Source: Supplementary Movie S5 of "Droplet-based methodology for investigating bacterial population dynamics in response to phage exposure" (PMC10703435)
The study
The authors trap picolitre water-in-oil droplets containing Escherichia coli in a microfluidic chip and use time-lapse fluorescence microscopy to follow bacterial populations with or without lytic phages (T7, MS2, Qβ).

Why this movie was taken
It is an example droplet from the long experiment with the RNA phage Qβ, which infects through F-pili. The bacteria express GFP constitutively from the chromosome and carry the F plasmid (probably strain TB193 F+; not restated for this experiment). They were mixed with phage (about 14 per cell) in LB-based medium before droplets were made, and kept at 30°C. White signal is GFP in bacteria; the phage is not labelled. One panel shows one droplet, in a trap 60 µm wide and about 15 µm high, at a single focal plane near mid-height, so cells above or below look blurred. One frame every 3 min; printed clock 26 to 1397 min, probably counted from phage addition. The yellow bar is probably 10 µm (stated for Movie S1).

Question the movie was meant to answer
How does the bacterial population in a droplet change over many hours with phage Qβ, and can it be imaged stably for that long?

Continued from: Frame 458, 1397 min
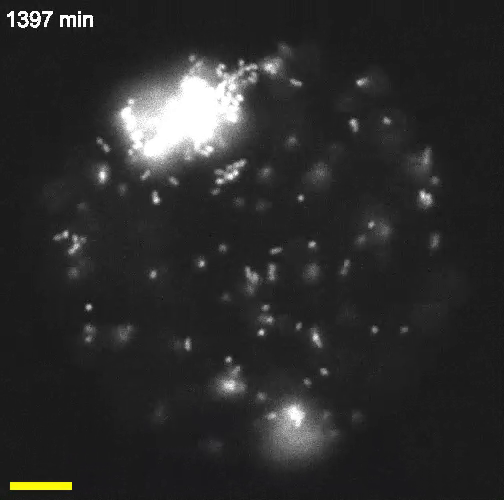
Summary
The droplet confines *E. coli* and Qβ with one finite nutrient supply. Qβ binds F-pili, and from other work its A2 protein blocks wall synthesis so the cell bursts (PMC7693330), but neither infection nor pili are visible here. The bacteria were already clumped at 26 min. Until 167 min a large edge aggregate held together while moving, and a central group stayed in place and probably grew slightly. Between 167 and 170 min everything rearranged at once, probably by flow or rotation, although droplet replacement cannot be excluded. Free cells then rose from about five to more than twenty by 179 min, too fast for division. Summed GFP rose by about a third from 92 min to a peak near 310, then declined slowly, as free cells shortened from about 1.8 to 1.5 µm. This suggests slow growth followed by arrest, probably through nutrient limitation. From about 470 to 600 min the aggregate shrank while free cells and small groups increased from about 35 to more than 50 and total GFP stayed level, so cells probably moved from aggregate to fluid. Afterwards cells joined and separated repeatedly without net change. A second disturbance pivoted the aggregate by roughly 35 to 40° between 1232 and 1235 min, and many bacteria persisted at 1397.

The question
The movie answers partly. It shows that a droplet can be followed for nearly 23 hours: its boundary, large aggregate and many sharp cells remain at 1397 min. Stability was imperfect, since contents shifted near 170 and 1235 min, and continuity across 170 is uncertain. Widespread lysis would have been recognised: in the paper's T7 droplet a clump lost most of its bright cells within 15 minutes, and nothing comparable happens here. Scattered lysis balanced by slow division is not excluded. Net growth can only be bounded, because the aggregate saturates and the jump in free cells followed stirring. The paper's phage-free droplet starts with far fewer cells, so it is not a matched control for growth, and the effect of Qβ remains unknown. The faint glow at 26 min says little about lysis: a nearly cell-free droplet in the paper's Movie S1 shows a similar fading glow, and total lysis by T7 did not raise it. It is probably medium fluorescence that bleaches.

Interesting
First, the clumps differ in strength: the aggregate's core stays together and even pivots as a unit at 1235 min, while the network at 806 min has opened by 809. Contact number or adhesin type could set this. I am confident of the difference, not its cause. Compare F-pilus, antigen 43 and curli mutants, with pili labelled by fluorescent, non-infectious MS2 particles.

Second, the aggregate loses about a quarter of its bright outline between about 470 and 600 min while GFP outside the clumps roughly doubles. Starving cells may release their contacts, or the aggregate may have turned as stirred cells entered focus. My confidence is moderate that cells moved, low on why. Take z-stacks and add fresh nutrients, or block motility, at this time.

Third, cells in focus dim by about a third and shorten, and rods in the aggregate become resolvable. Starvation could shorten cells and reduce GFP synthesis, but bleaching, low oxygen and tilt could contribute. My confidence is moderate for the change and low for the cause. Vary the light dose, and add a ribosomal-promoter reporter and a death stain.

